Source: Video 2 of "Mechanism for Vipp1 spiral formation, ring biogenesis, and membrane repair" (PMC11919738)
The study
The authors use fast atomic force microscopy (F-AFM), fluorescence microscopy and electron microscopy to study how purified Vipp1 from the cyanobacterium Nostoc punctiforme assembles on membranes in vitro.

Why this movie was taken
It is one of two similar F-AFM timecourses of Vipp1 on a membrane patch. There are no cells and no fluorescent labels. A lipid bilayer patch, made from E. coli total lipid extract, lies on flat mica under buffer. In these experiments, Vipp1 (3.5-7 µM) is injected into the chamber while imaging is under way; this is probably the unmodified protein in low-salt buffer (0-10 mM NaCl), but the caption does not say. A tapping tip scans the surface line by line. Colour probably shows height (dark red low, yellow to white high), though the channel is not stated. Single panel; the large patch is the membrane and the surround is the mica support. The printed clock runs from 0 to 186.20 s over 99 frames, about 1.9 s apart. No scale bar is given.

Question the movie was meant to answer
Does Vipp1 bind the membrane patch, and if so where, when and in what form?

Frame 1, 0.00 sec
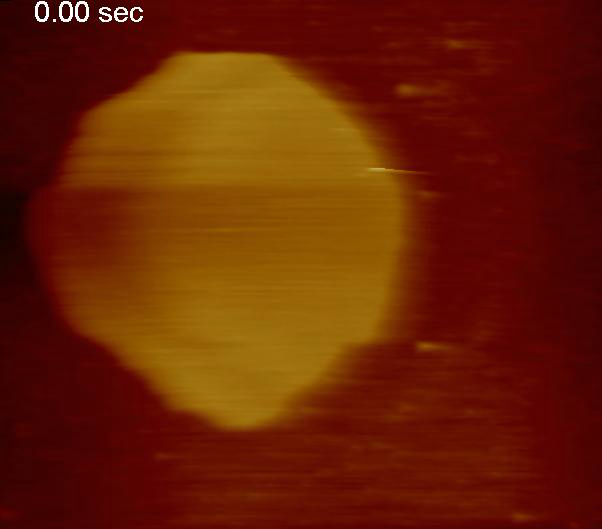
The system here is a single bilayer patch of E. coli lipids resting on mica, waiting to meet Vipp1, a protein that cyanobacteria and chloroplasts need to build and maintain thylakoid membranes. Vipp1 is related to ESCRT-III. In other work on a Synechocystis relative, a positively charged helical hairpin makes the first contact with anionic lipids and the N-terminal amphipathic helix strengthens it; packing defects also help (PMC12636044). Subunits then join into rings, rods, spirals or carpets, and preformed rings can come apart on anionic membrane to make carpets (PMC7577978). This extract supplies anionic phosphatidylglycerol and cardiolipin. It also offers two different sites: a flat, well-packed interior, and a rim where lipids probably curve over to hide their tails from water, exposing packing defects. The experiment asks which of these Vipp1 uses, and whether it arrives as preformed rings or assembles in place.

At this moment the membrane looks bare. The patch stands above the mica as a continuous plateau with a rounded, closed outline, and its surface carries no rings, filaments or raised rim. The step in height across its middle follows the scan lines, so it is not a second membrane layer. A streak at one edge and a few specks on the mica could be loosely held lipid or protein, but one frame cannot identify them, nor show whether Vipp1 has been injected yet.

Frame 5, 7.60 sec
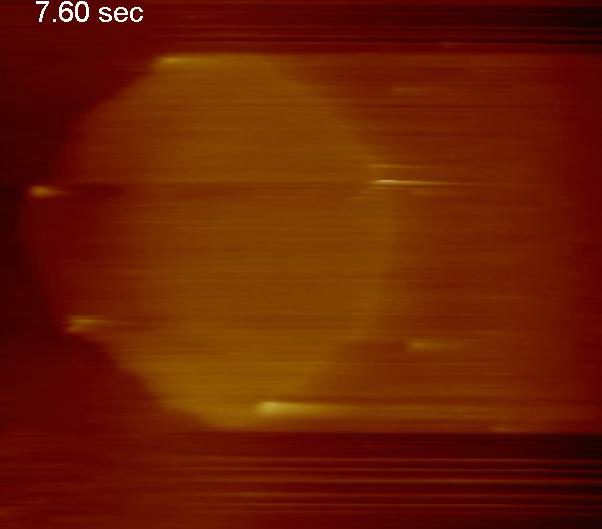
Vipp1 has probably reached the patch and is beginning to bind, and the sites it takes are all on the rim. One raised spot appears on the left rim by 1.90 s and holds its place in every later scan, so it is anchored, not drifting past. A second appears near the patch's lower tip at 5.70 s and is taller and larger at 7.60 s, when two more mark the lower-left and upper rim. The flat interior stays bare. This fits amphipathic helices inserting where curved lipids expose packing defects, with subunits then joining in place. Preformed rings or lipid debris sticking to the edge could look similar, as no ring or filament is resolved yet.

The bright streak on the right rim shifts between scans, so it may be loosely held material or a tip disturbance. The patch's fainter contrast arises abruptly along whole scan lines and does not show membrane thinning. At least one speck on the mica is firmly stuck, not loosely held.

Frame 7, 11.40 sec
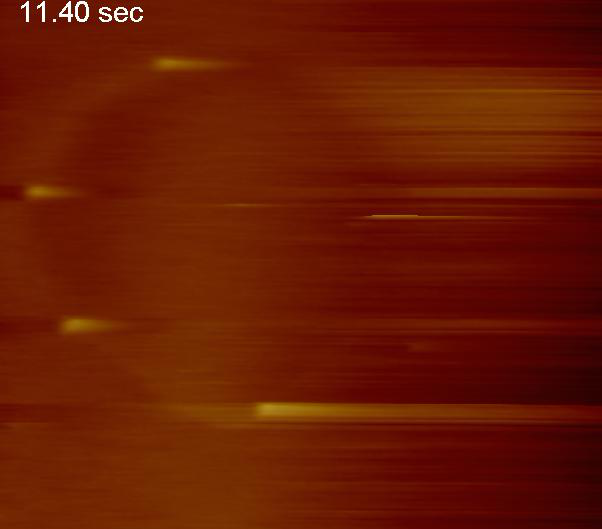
The protein assemblies, if that is what the rim spots are, have stayed where they first bound and are probably adding subunits there. All four sites hold their places through 11.40 s. The lower-left one goes from ragged at 7.60 s to compact at 9.50 s, and the upper one thickens across the scan lines. No new site appears on the rim, and none of the four visibly spreads along it, so growth looks local, as expected if a seeded cluster recruits more Vipp1. Poorer tip tracking could also broaden the spots, and it explains their lengthening tails, so growth is tentative.

The bilayer has not dissolved: its plateau nearly vanishes at 11.40 s, but the stuck speck on the mica fades in the same scan, so contrast was lost across the image. The rim spots remain clear, which suggests they stand taller than the bilayer. Any protein on the interior could not be judged in this scan.

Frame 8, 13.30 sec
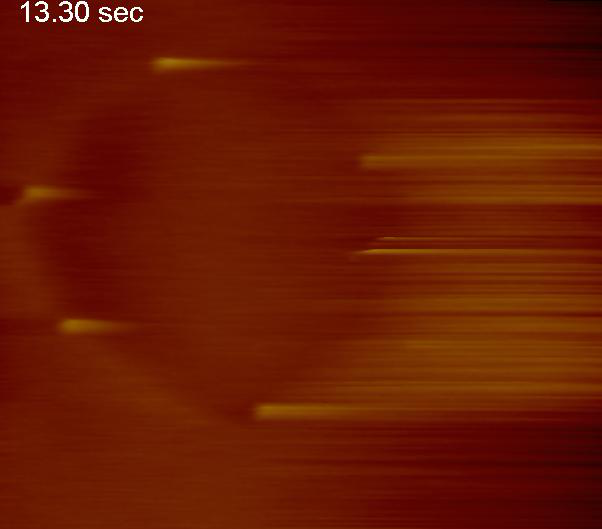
Vipp1 has probably found a fifth binding site on the rim, this time on the patch's upper right side, where no spot was resolved at 11.40 s. The new spot has a compact front several scan lines thick, like the four earlier spots, so it is probably an attached particle. Having appeared in only one scan, it still has to prove it is anchored. If it stays, rim binding is reaching a separate stretch of edge through independent seeding, since no raised material joins it to its neighbours. The thin streaks just below it have moved again, so they look more like loose material or a tip disturbance.

The four older assemblies hold their places without clear enlargement, which gives no support to the growth suggested earlier. The bilayer's closed outline is visible again, confirming that it persisted, but its interior now reads darker than the mica. This contrast reversal means brightness is not a dependable height here, weakening my inference that the spots stand taller than the bilayer.

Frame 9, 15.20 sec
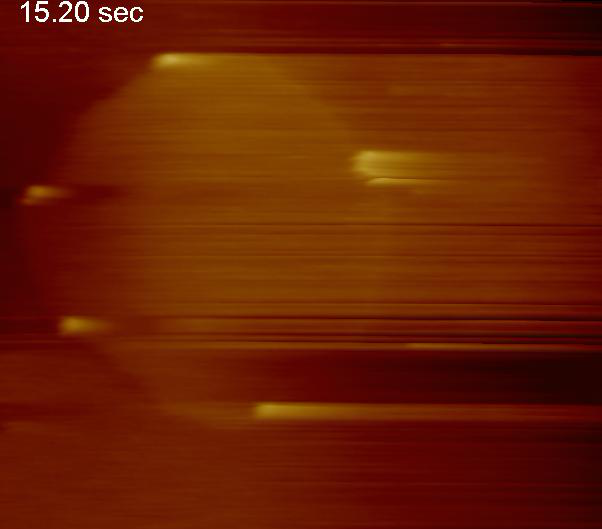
The fifth rim assembly has held its place on the upper right edge for a second scan, so it is probably anchored there, and it may already be gaining material. It now spans nearly twice as many scan lines as at 13.30 s, whereas the other four sites keep about the same thickness, so a general loss of tip tracking does not easily explain the change. Added Vipp1 subunits or the capture of a second particle could do this; one scan cannot separate them. The thin streaks lower on that rim have vanished and one now lies directly beneath the enlarged spot, as if loose material had moved next to it, though tip drag could also produce this.

The bilayer again stands out above the mica over most of its area, supporting the view that its contrast reversal was instrumental. No particle or filament is resolved on its interior, so visible binding remains restricted to separate points on the edge.

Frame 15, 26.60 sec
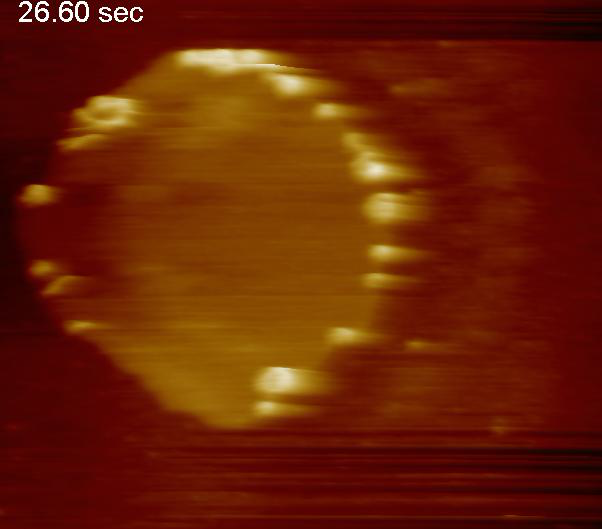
Vipp1 has moved from sparse seeding to rapid recruitment along the bilayer's rim, probably as protein concentration at the patch rises. Five attached sites at 15.20 s become about fifteen by 26.60 s, most appearing after 19.00 s, when tip tracking was already steady. The stuck speck on the mica stays small, so the increase is real binding and growth.

New assemblies mostly seed in gaps and then enlarge in place. Along the upper rim, separate spots join into a continuous raised band by about 20.90 s and thicken. Growth is uneven: the first-seen left site stays small, while a newcomer near the lower tip outgrows its older neighbour.

On the upper-left rim, a thin deposit seen at 19.00 s widens into a ring with a low centre by 24.70 s, still present at 26.60 s. This favours subunits building a ring or spiral in place over a preformed ring docking, at least here. The interior carries no resolved assemblies, and the patch keeps its outline, so rim binding has not visibly consumed the membrane.

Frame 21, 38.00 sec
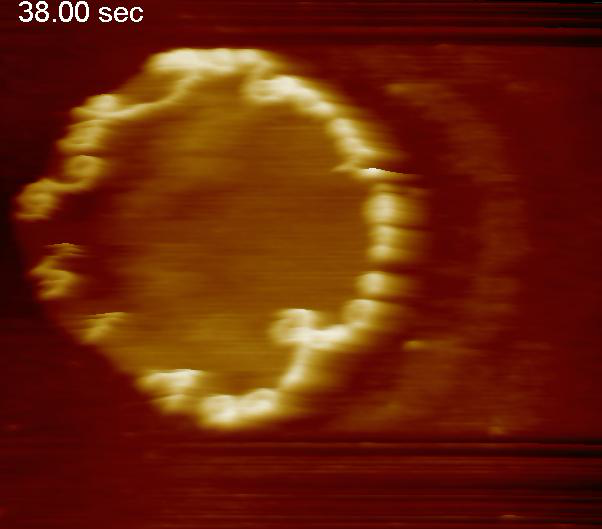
Vipp1 has gone from isolated assemblies to an almost continuous belt around the membrane edge, and it is now building thin, curved strands, which looks like polymerization in place. New deposits fill gaps between older sites. The right rim becomes a chain of touching beads, while a wide bare stretch remains at lower left. The first-seen left site, previously slow, grows into a curl joined by a strand to a newer curl above it.

The ring on the upper-left rim was not a stable closed ring as I implied: it stretches into an open loop by 30.40 s, and by 38.00 s a strand links it to the upper band. Near the lower tip, a compact assembly elongates, then forms a curl with a low centre by 36.10 s that reaches onto the interior while staying tied to the rim. Filaments with built-in curvature could probably do this. One lower-left spot fades, then material returns nearby, so some attachment may be reversible.

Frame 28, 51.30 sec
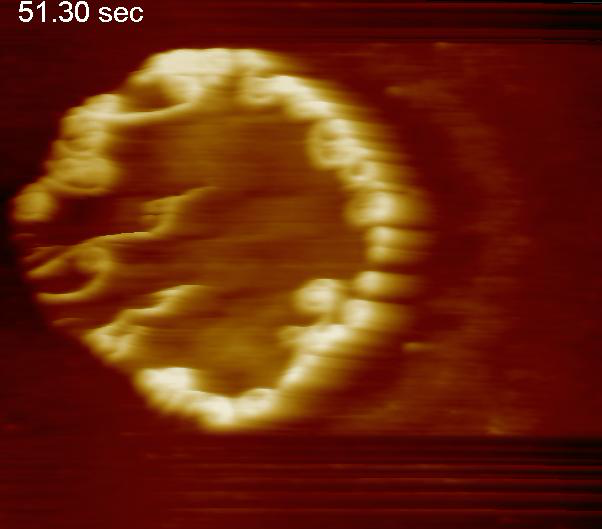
Vipp1 is now polymerizing inward, sending thin filaments from the rim across the flat bilayer. At the left rim, ragged short strands resolve into a hook by 45.60 s. The strand reaching inward from it then lengthens in each scan, its far end advancing almost a fifth of the patch's width by 51.30 s, while a second filament extends more slowly from the lower-left rim. Both trace back to the edge and no isolated assembly appears on the interior, so the rim probably nucleates polymers that can then cover packed lipid. The filaments bend and kink between scans, so they are flexible and only loosely held. Subunits may add at the free end or at the base, and the tip could drag strands along its scan direction.

Elsewhere, filaments coil: the upper-right rim swells into a ring with a low centre by 49.40 s. The lower-right curl folds back towards the rim by 45.60 s, then a compact round assembly forms nearby, so early curls are remodelled rather than fixed. The upper band also thickens.

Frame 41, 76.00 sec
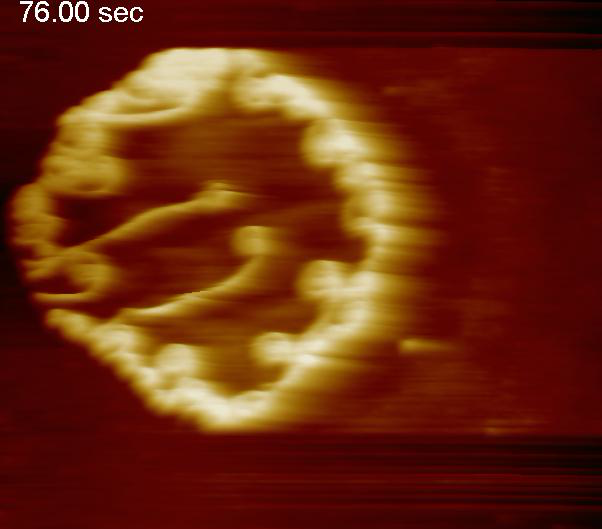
The two inward Vipp1 filaments have switched from fast extension to settling and curling at their free ends. By 55.10 s the lower filament, which I had called the slower one, surges across the bilayer, and both are near full reach by 58.90 s. They then hold their paths for about 17 s, and their ragged outlines become smooth, so they are probably now held firmly by lipid contacts, perhaps stiffened by added or bundled strands.

The lower filament's tip bends into a rounded knob by 58.90 s and keeps it; the upper tip is blunter and less settled. Intrinsic curvature could wind a free end into a tight coil, diverting new subunits from elongation, though no turns are resolved. Depletion of Vipp1 is a weaker explanation, because the rim still recruits: beads close the lower-left gap by 64.60 s, the left gap fills by 76.00 s, and rounded assemblies bulge inward near the lower tip.

The bilayer between the filaments has meanwhile sunk toward the level of the mica, keeping only about a quarter of its starting contrast at 76.00 s, against about two thirds in the bay near the lower tip. Lipid might be thinned or drawn toward the protein, but height contrast beside tall assemblies can also be lost in imaging, so membrane loss is not established.

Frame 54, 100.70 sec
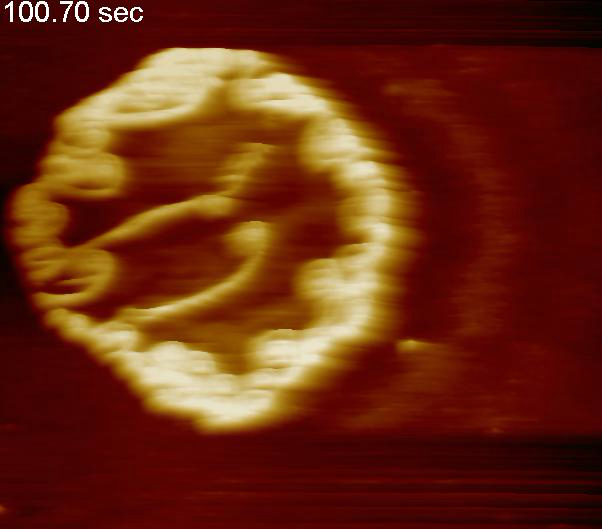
Vipp1 is extending again from the upper filament, so what I called settling was only a pause, and the new material is probably a second strand that has grown along the old shaft. Faint, broken material stands off the blunt end by 83.60 s and becomes a short, bent strand by 89.30 s. It hardly lengthens for about 10 s, then reaches sharply towards the upper-right rim at 100.70 s. From 91.20 s it can be seen leaving the shaft's upper side just short of the blunt end, which stays in place. Simple addition of subunits at the blunt end fits this less well, as does pushing the whole polymer out from the rim. The new stretch is ragged, as the growing filaments were earlier, so it is probably still loosely held.

The lower filament keeps its knob and does not extend, consistent with a coiled end that stalls elongation. At the rim, Vipp1 now mostly fills in: near the lower tip, gaps between bulges and edge close into a broad mass by about 87 s, and the left curl's low centre narrows around what may be an inner strand, as in a winding spiral. The patch outline holds.

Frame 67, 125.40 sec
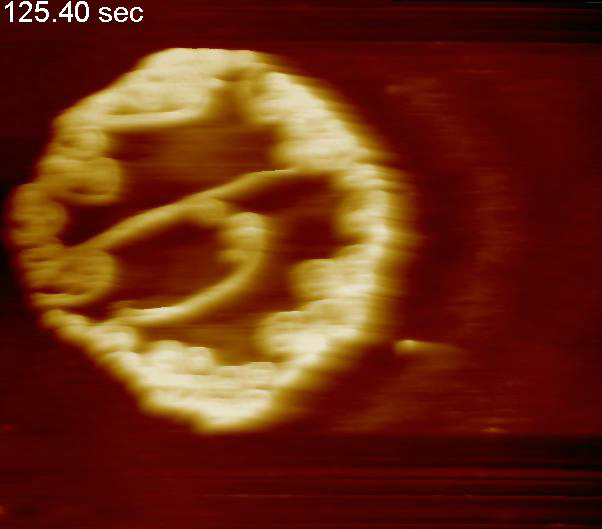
The upper Vipp1 filament has bridged the membrane, its free end apparently captured by the upper-right rim. The ragged new strand swings toward the rim assemblies and reaches them by 104.50 s, then loses its kink and becomes smooth by about 118 s, as expected if being held at both ends steadies it and lipid contacts or added strands firm it up. The old blunt end remains as a side bulge while the bridge continues from the shaft's upper side, which supports a second strand having grown along the shaft.

The lower filament still does not lengthen, but its knob enlarges until it nearly touches that bulge, and a second lobe appears on the shaft's inner side by 121.60 s. Its end has therefore stopped elongating without becoming inactive; it probably keeps coiling or recruiting subunits.

At the rim, the left curl's low centre shrinks inward scan by scan and is almost closed by 125.40 s, consistent with inward winding, and the upper-right assemblies merge into a broad mass. The patch outline holds.

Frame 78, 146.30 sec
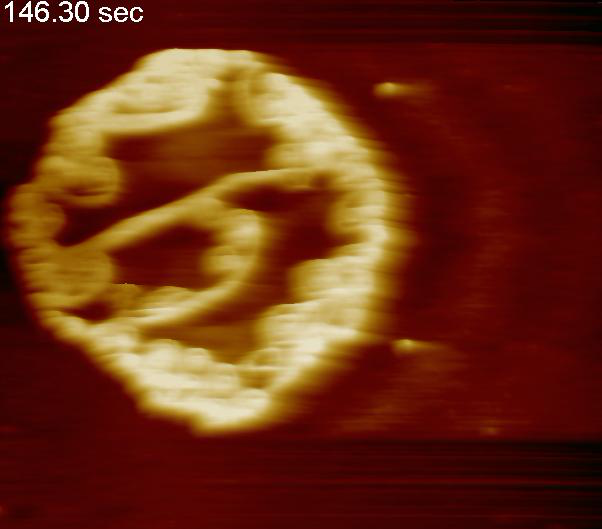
Vipp1 is now linking its separate filaments into a network and thickening those already laid down. The lower filament's second lobe grows as ragged material at 129.20 to 133.00 s and becomes a smooth, rounded bulge by 136.80 s. Over the same scans its knob closes the remaining gap to the upper filament's old blunt end, and the junction then persists. Neighbouring polymers probably bind laterally, although mere contact below the tip's resolution could look the same.

New material also builds along existing Vipp1. Near the lower filament's base, flickering fragments give way by 142.50 s to a band along the shaft's inner side, and ragged material at its end touches the left rim assembly in the 146.30 s scan. This suggests that polymers can template neighbouring strands. The bridge, straight until 138.70 s, bends beyond the junction by 142.50 s and gains ragged material near its rim end by 146.30 s, so it is not yet firmly held.

Growth is not confined to the patch. A speck on the mica near the upper-right rim, faint until 127.30 s, gains about threefold in contrast by 129.20 s and keeps growing to about 136.80 s, while the belt's contrast is unchanged. Vipp1, perhaps on a scrap of lipid, could have landed there, but nothing identifies the material. The patch outline holds.

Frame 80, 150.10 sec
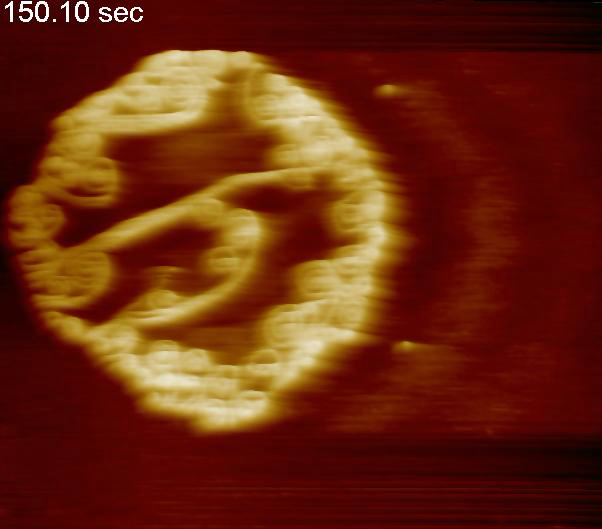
Vipp1's newest strand is still loose and now stands off the lower filament in a faint hook, probably as a flexible polymer with built-in curvature. The ragged material that touched the left rim assembly at 146.30 s did so in that one scan only: it is in flickering fragments at 148.20 s, and by 150.10 s a clear gap separates the two. What remains forms a smoother lobe on the lower filament's inner side, with the hook reaching inward from it. No lasting link was made there. The whole image sharpens over the same two scans, so a change at the scanning tip could have moved so loosely held a strand, or made it look joined before.

The rounded assemblies now show their likely construction: fine concentric arcs appear within several along the left rim, and the lower filament's second lobe shows a small ring-like centre. This supports wound spirals, whose turns I could not resolve before. Because detail sharpens across the whole patch, better tip resolution, not sudden rearrangement, probably reveals them.

The bridge keeps its bend and the junction persists.

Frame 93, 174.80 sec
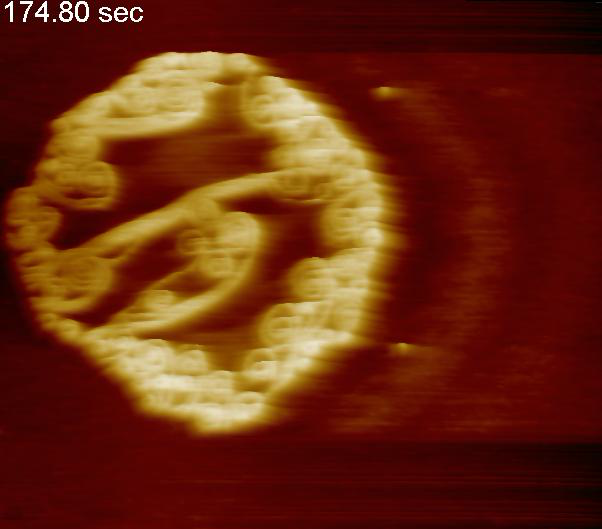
Vipp1's loose inner strand has found a new attachment, and a small ring has formed beside it, probably by a flexible end curling until it meets another part of the assembly. The strand's hook still flickers at 153.90 s, reaches the lower filament's second lobe as broken fragments by 157.70 s, and is a thin, nearly straight link by 159.60 s. So the hook at 150.10 s was not its final state. The ring appears next to that lobe by 161.50 s and stays about the same size, as a closed or stalled coil might. A docked, preformed ring is possible, but the ragged material that came first in that place favours local assembly.

The bridge's rim end follows a different order. The swelling under it shows a low centre, like a small ring, by 163.40 s. Ragged material appears beneath it only at 167.20 s, and from 171.00 s an outer arc runs around it to the rim assemblies, so a coil seems to form first and a later strand loops past it. Another thin strand, present from 159.60 s, runs from the upper shaft to the left rim assembly. New growth still starts beside existing Vipp1, and no assembly begins in the open areas of the patch.

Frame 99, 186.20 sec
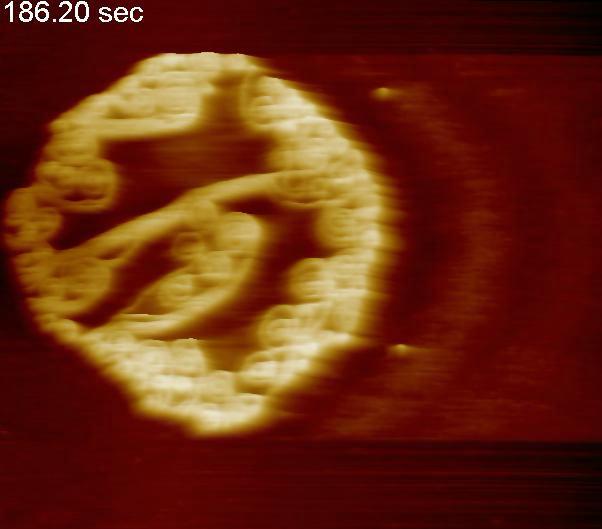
Vipp1 is winding a new coil in the pocket between the lower filament and its thin inner link, one of the few places where the pattern is still clearly changing. The small lobe there enlarges steadily from 176.70 s, and by 186.20 s it is a rounded assembly with concentric arcs that nearly fills the gap to the link, leaving about half of the pocket's open area. Subunits probably add to a curved strand held between existing polymers, although the link itself could be curling inward. Short strands lying near the filament's base suggest material that might feed this growth.

The neighbouring ring keeps its size, so a closed or stalled coil remains plausible. The bridge and junction persist, and a rim bulge near the lower tip fills slightly.

In this patch, Vipp1 started at the edge, then spread as filaments and spirals. The open areas carry no resolved assemblies and the belt's outer outline holds, so the interior can support Vipp1 polymers but seems to nucleate them poorly. How much bare bilayer is left is less certain: the bay near the lower tip still stands above the mica, but the pocket between the lower filament's knob and the right rim now reads at mica level, which could mean lost lipid or lost contrast beside tall protein.

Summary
Vipp1 appears to nucleate at the edge of the bilayer, where curved lipids probably expose packing defects, and then polymerizes over the flat membrane. The patch was bare at 0 s. One rim assembly appeared by 1.90 s, and there were five by 15.20 s. Recruitment then accelerated, probably as protein concentration rose, giving about fifteen by 26.60 s and an almost continuous belt by 38.00 s.

From about 45 s, filaments extended inward from the left and lower-left rim. Both paused at about 59 s. A new strand, probably grown along the upper one, stood off its end by 83.60 s and reached the opposite rim by 104.50 s. The lower one formed a knob that met the upper filament by 136.80 s.

Ragged strands tended to become smooth, probably through lipid contacts or added strands. Later material appeared mainly beside existing polymers. Concentric arcs, clear from 150.10 s, suggest that many rounded assemblies are spirals. Coiling continued at 186.20 s. The belt kept its outer outline, but the open interior sank toward the level of the mica in places, so the state of the bare bilayer there is uncertain.

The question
The movie answers this partly. Binding and its location are clear if the added material is Vipp1, which no label or protein-free control confirms here. Material built up overwhelmingly on the patch. Specks on the mica stayed small in outline, though two gained height, one of them abruptly between 127.30 and 129.20 s, so deposition was not exclusive to the membrane. On the patch it bound the rim first, by 1.90 s, with five sites at 15.20 s, and covered the interior only later, as filaments traced back to the rim (51.30 s). The forms seen are compact assemblies, flexible filaments, probable spirals and a few rings (150.10 to 186.20 s).

The injection time is unknown, so the true binding delay is too. Local growth favours assembly in place, but the form that first docks is unresolved.

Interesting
Rim dependence: the interior carried filaments but started no resolved assemblies, which suggests that nucleation, more than growth, needs defects. In the companion timecourse, the first filaments also started at the patch edge. I am fairly confident of the pattern, less of the cause. Patches with artificial holes, or with varied anionic lipid and packing, would test it.

Growth along existing strands: the bridge (83.60 to 118 s) and the band at the lower filament's base (142.50 to 146.30 s) formed beside older polymer. Lateral templating could explain this. My confidence is moderate. Adding labelled Vipp1 in pulses, or mutating lateral contacts, would locate new subunits.

Loose strands that become fixed: ragged filaments smoothed, and one strand that touched the left rim assembly in a single scan (146.30 s) was linked instead to the lower filament's lobe by 159.60 s. Vipp1 might search for contacts before settling, which could help networks span damaged membrane. This is speculative, since the tip could drag strands and its resolution changed at that time. Varying scan force, speed and direction, or imaging without a tip, would test it.

Sinking interior: between the filaments, the bilayer lost about three quarters of its height contrast over the mica by 76.00 s. Vipp1 might draw lipid into its coats, but contrast loss beside tall protein is a simpler possibility: in the companion timecourse, open bilayer lost some height contrast while still looking smooth and intact. A fluorescent lipid would separate them.

